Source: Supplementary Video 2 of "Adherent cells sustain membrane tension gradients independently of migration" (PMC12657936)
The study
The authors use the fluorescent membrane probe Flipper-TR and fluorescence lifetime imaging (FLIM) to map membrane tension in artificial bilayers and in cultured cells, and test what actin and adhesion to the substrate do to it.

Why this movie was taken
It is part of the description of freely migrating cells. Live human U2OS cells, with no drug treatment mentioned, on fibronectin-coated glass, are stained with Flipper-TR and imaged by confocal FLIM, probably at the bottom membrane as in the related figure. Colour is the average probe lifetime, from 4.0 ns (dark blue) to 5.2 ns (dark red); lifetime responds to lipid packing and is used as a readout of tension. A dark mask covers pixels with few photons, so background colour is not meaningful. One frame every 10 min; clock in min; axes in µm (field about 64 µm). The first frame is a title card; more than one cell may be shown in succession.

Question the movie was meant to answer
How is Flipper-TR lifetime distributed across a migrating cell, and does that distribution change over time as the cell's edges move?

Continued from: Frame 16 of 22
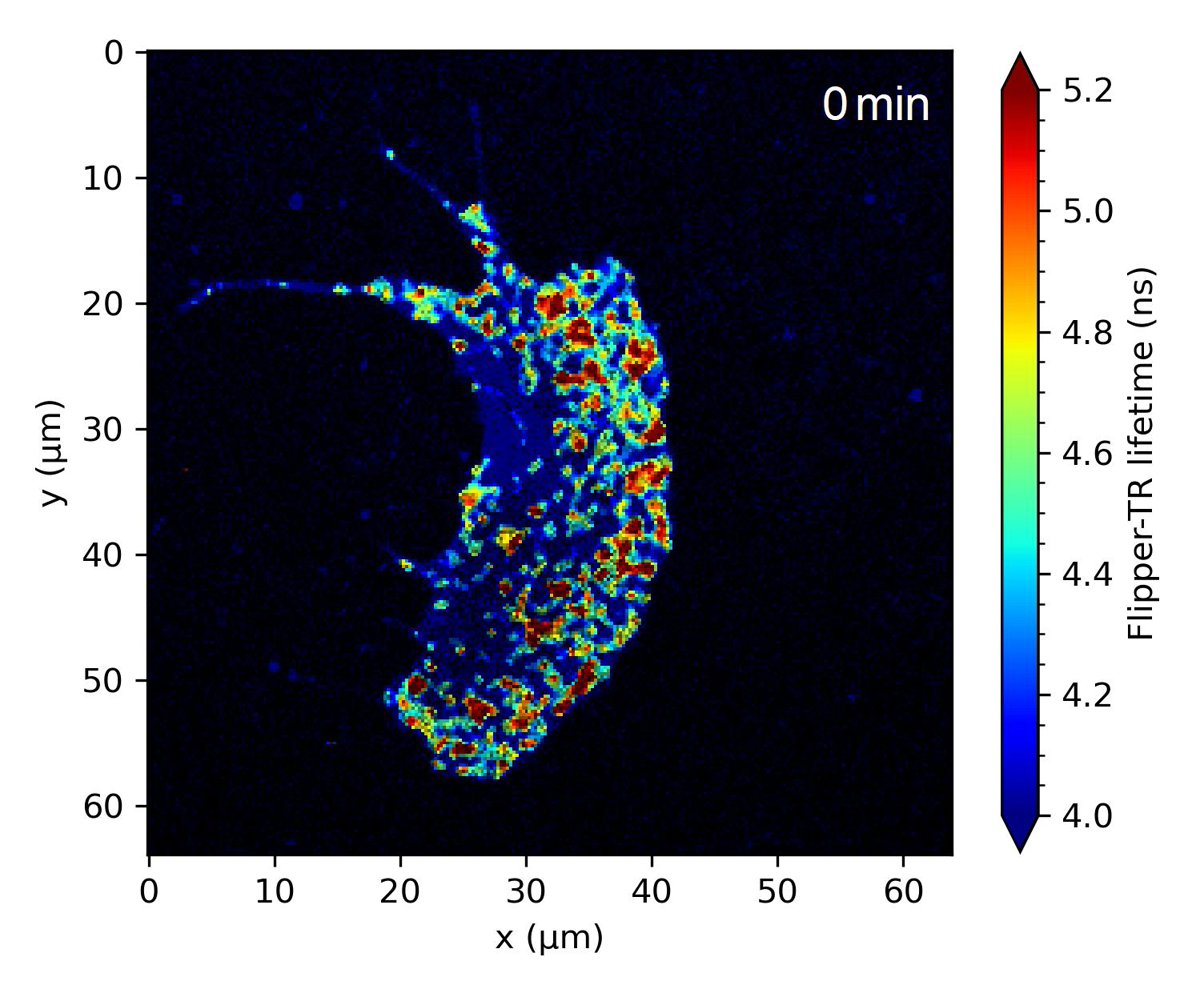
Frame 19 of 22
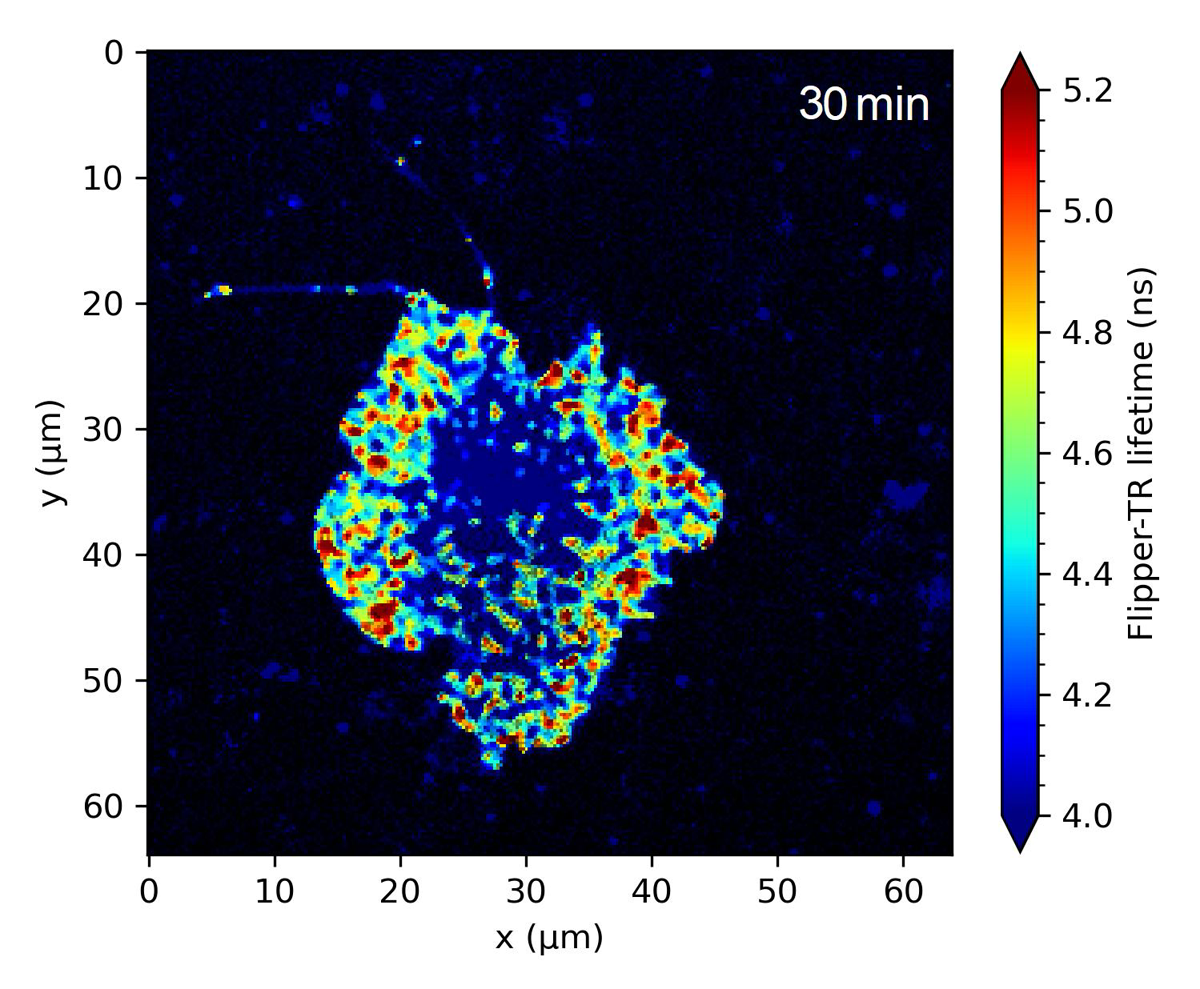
The third cell starts the same reversal as the second: it opens a new front on its concave side while one end of its old flank is already withdrawing. A lobe pushes out about 6 µm by 10 min, broadens by 20 min, then forms two rounded lobes, the upper reaching back to the base of a retraction fibre. Actin polymerisation and fresh adhesion probably drive this. From the first 10 min the upper end of the old flank backs away at 2-3 µm per frame, about 7 µm in all, while its middle bulges some 4 µm outward and becomes jagged. The lower horn narrows and shortens slightly.

Flipper-TR averages about 4.4-4.5 ns in the lobe's rim when it first appears, with patches above 5, and about 4.6 from 20 min, matching the old flank. The high band is therefore partly there within 10 min and complete within 20, although the early difference is close to the patch-to-patch scatter. Where the old flank survives, its band stays at about 4.5-4.6 ns, so the new front's band does not visibly drain it.

The low pocket, once at the margin, shifts only about 3 µm and becomes enclosed by the new lobes. It probably marks the cell body, where weaker coupling to the substrate or internal probe could lower lifetime.

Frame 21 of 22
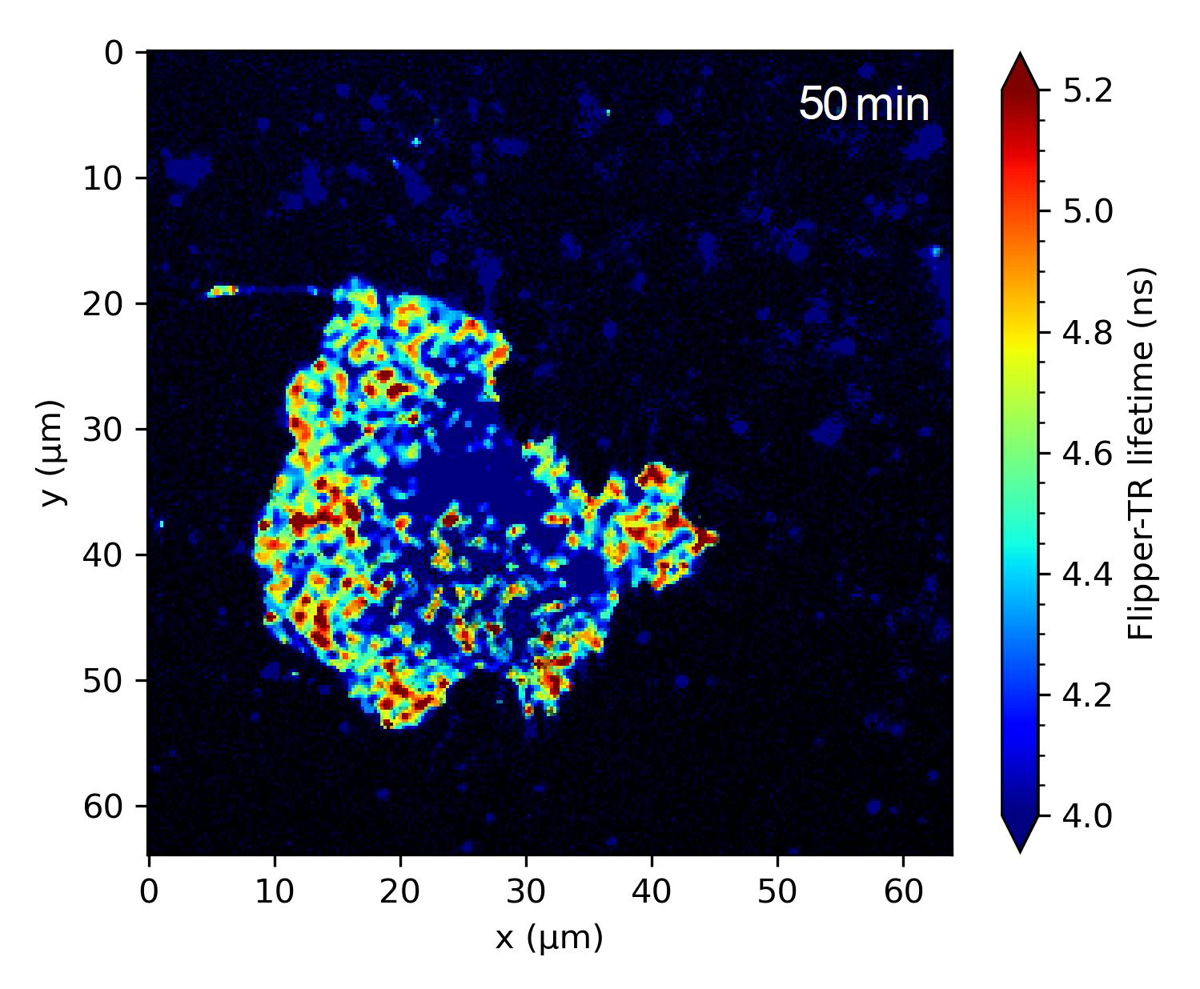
The third cell carries its reversal through: the former concave side becomes one broad front, and the old convex flank shrinks to a trailing remnant. The two lobes merge as the front advances about 4-5 µm in 20 min, roughly 0.2 µm/min, and its lower end pushes about 6 µm further down. It also spreads along one of its old retraction fibres. The old flank's upper part keeps withdrawing at about 3 µm per frame, leaving faint fibres, and by 50 min only a necked protrusion remains, its tip hardly moved and so probably still anchored while myosin pulls the rest inward. Total spread area stays nearly constant, so the front gains about as much ground as the old flank loses.

Flipper-TR averages about 4.5-4.6 ns in the margin of the new front. The shrinking remnant dips to about 4.4-4.5 at 40 min and is back near 4.5-4.6 at 50, so membrane being pushed and membrane probably being stretched against adhesions look alike.

The low central pocket follows the new front by 2-3 µm, less than the front itself moves, and is exposed at the new notch, consistent with its marking a cell body that lags behind the front.

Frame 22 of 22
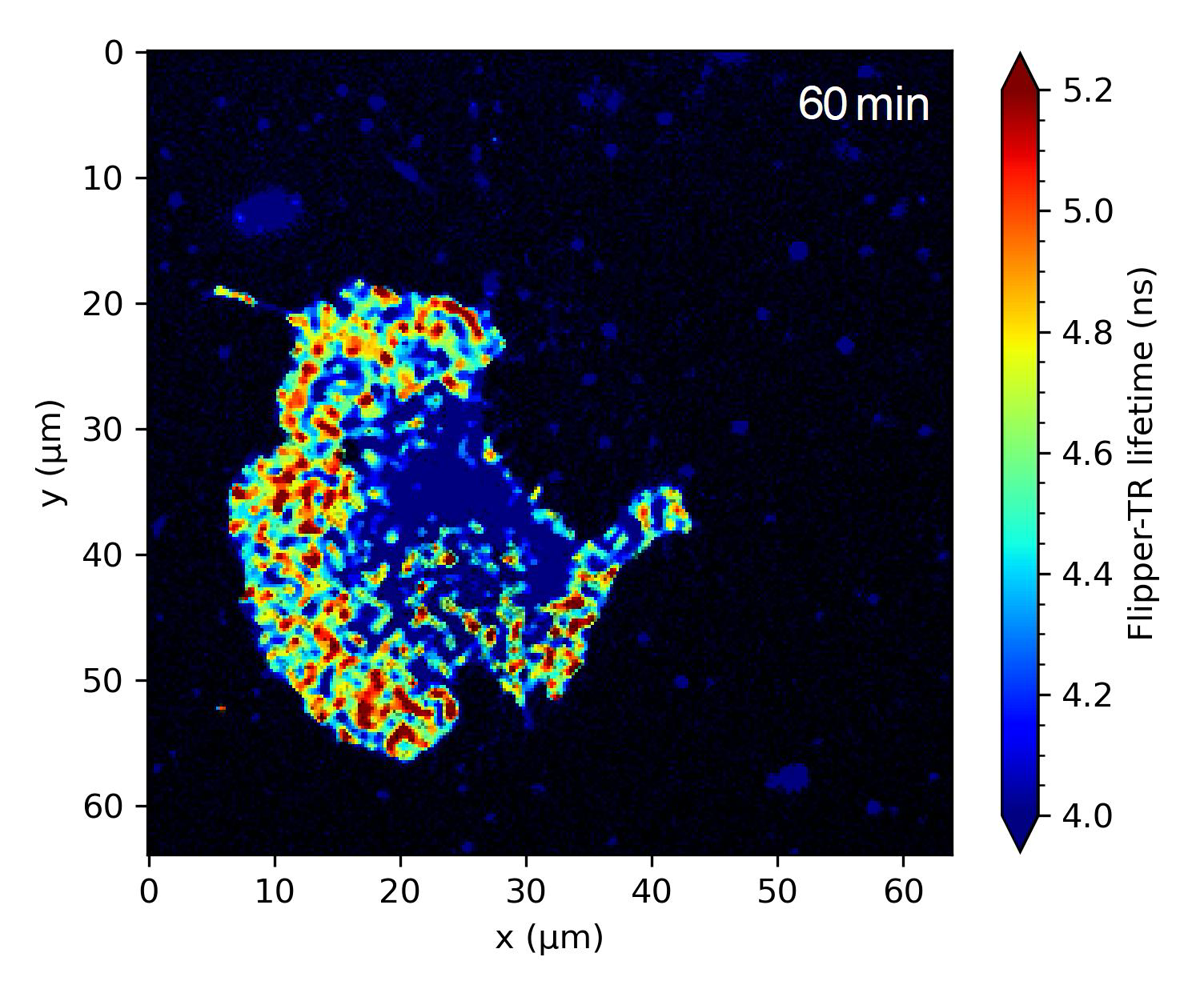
The third cell finishes its reversal: it is again a crescent, with its polarity flipped. The new front advances about 2-3 µm along its middle and at its lower end and 1-3 µm along its lower flank, probably by continued actin polymerisation on fresh adhesions, and Flipper-TR averages about 4.6-4.7 ns over the ground it gained, against about 4.4 in the rest of the margin.

At the rear, the old flank's remnant loses more than half its area and thins to a stalk, and its tip draws back about 2 µm, so the anchorage I inferred is probably giving way to contraction. Its lifetime drops from about 4.5-4.6 to 4.3-4.4 ns, while the front at the same distance from the edge stays near 4.6, so its narrowness alone does not explain the fall. This is as expected if tension falls when adhesions release, though it is one frame and few pixels, and the remnant had dipped to about 4.4-4.5 at 40 min too. The low pocket now borders the trailing margin, with the rim there reduced to fragments, as in a cell body left behind a broad lamella.

Across these cells, long lifetime thus relocates with spread, probably adhered margins within 10-20 min, but marks neither direction nor advance alone.

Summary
U2OS cells crawl on fibronectin, where actin pushing, myosin contraction and adhesion probably load the plasma membrane, with cortex and adhesions slowing lipid flow. Flipper-TR reports the resulting lipid packing, though composition and internalised probe also contribute.

Three fields appear, each with its own clock. In the first (0-60 min), the right cell crawls at about 0.1 µm/min toward its convex side, slower after 40 min, while its concave rear withdraws at constant spread area; its neighbour barely moves, yet both keep long-lifetime margins. A third cell, at the border, withdraws from view by about 40 min. In the second (0-50 min), a crescent-shaped cell opens a front on its concave side, visible by 10 min and fastest from 10 to 20 min, as its upper horn shortens and then narrows into a probable tail. In the third (0-60 min), a cell does likewise: a lobe appears by 10 min while the upper end of the old flank is already backing away, the flank's middle holds out until about 30 min, and a stalked remnant trails a flipped crescent at 60 min.

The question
Lifetime is longest in a peripheral band several micrometres deep, averaging about 4.5-4.7 ns in the first and third fields and 4.7-4.9 ns in the second, with patches above 5 ns, and lowest, about 4.0-4.4 ns, toward the centre or the trailing margin. The pattern changes as edges move: newly gained ground generally reads as long as the existing margin or longer, and new lobes acquire the band within 10-20 min (frames 3-6, 10-13, 16-19). The band also persists in stationary flanks and a probable tail, so it marks spread margins rather than direction. It is short or falling at several withdrawing margins: the right cell's rear, the border cell, and the third cell's last remnant (frame 22).

The movie answers distribution and change clearly over tens of minutes, but only partly as tension: few cells, no actin or adhesion marker, fine patches that do not recur between frames and so may be noise, and no view of faster equilibration.

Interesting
1. Two crescent cells reverse toward their concave side, and one end of the old margin withdraws while the new front grows: in the third cell from the first 10 min, in the second mostly while the lobe grows fastest. In other cells, a Rac-driven protrusion raises membrane tension and activates Rho at the opposite side (PMC13279283), and in neutrophils tension suppresses secondary fronts (PMC4900667), so a mechanical link is possible. The timing overlaps, but 10 min frames cannot say which came first, and the cause is a guess. Imaging Rac and Rho sensors with FLIM every 30 s, then locally photoactivating Rac at the rear, would test it.

2. The low-lifetime pocket lags the reversing front, moving about 7 µm while the outline's centre moves about 11 µm (frames 16-22). It probably marks the cell body, through weak substrate coupling, different lipids or internal probe. The lag is fairly certain, the cause is not. A nuclear label, TIRF or interference imaging of substrate contact, an endosome marker and an osmotic shock would separate these.

3. Retraction fibres of the third cell carry discrete spots reading about 4.6 ns or more, including one at a fibre's far end in frames 19, 21 and 22. They could be migrasomes, which in other cells are enriched in TSPAN4 and cholesterol (PMC9950420), or residual adhesions. Confidence is low, with few photons; TSPAN4 and paxillin labels with longer photon collection would decide.

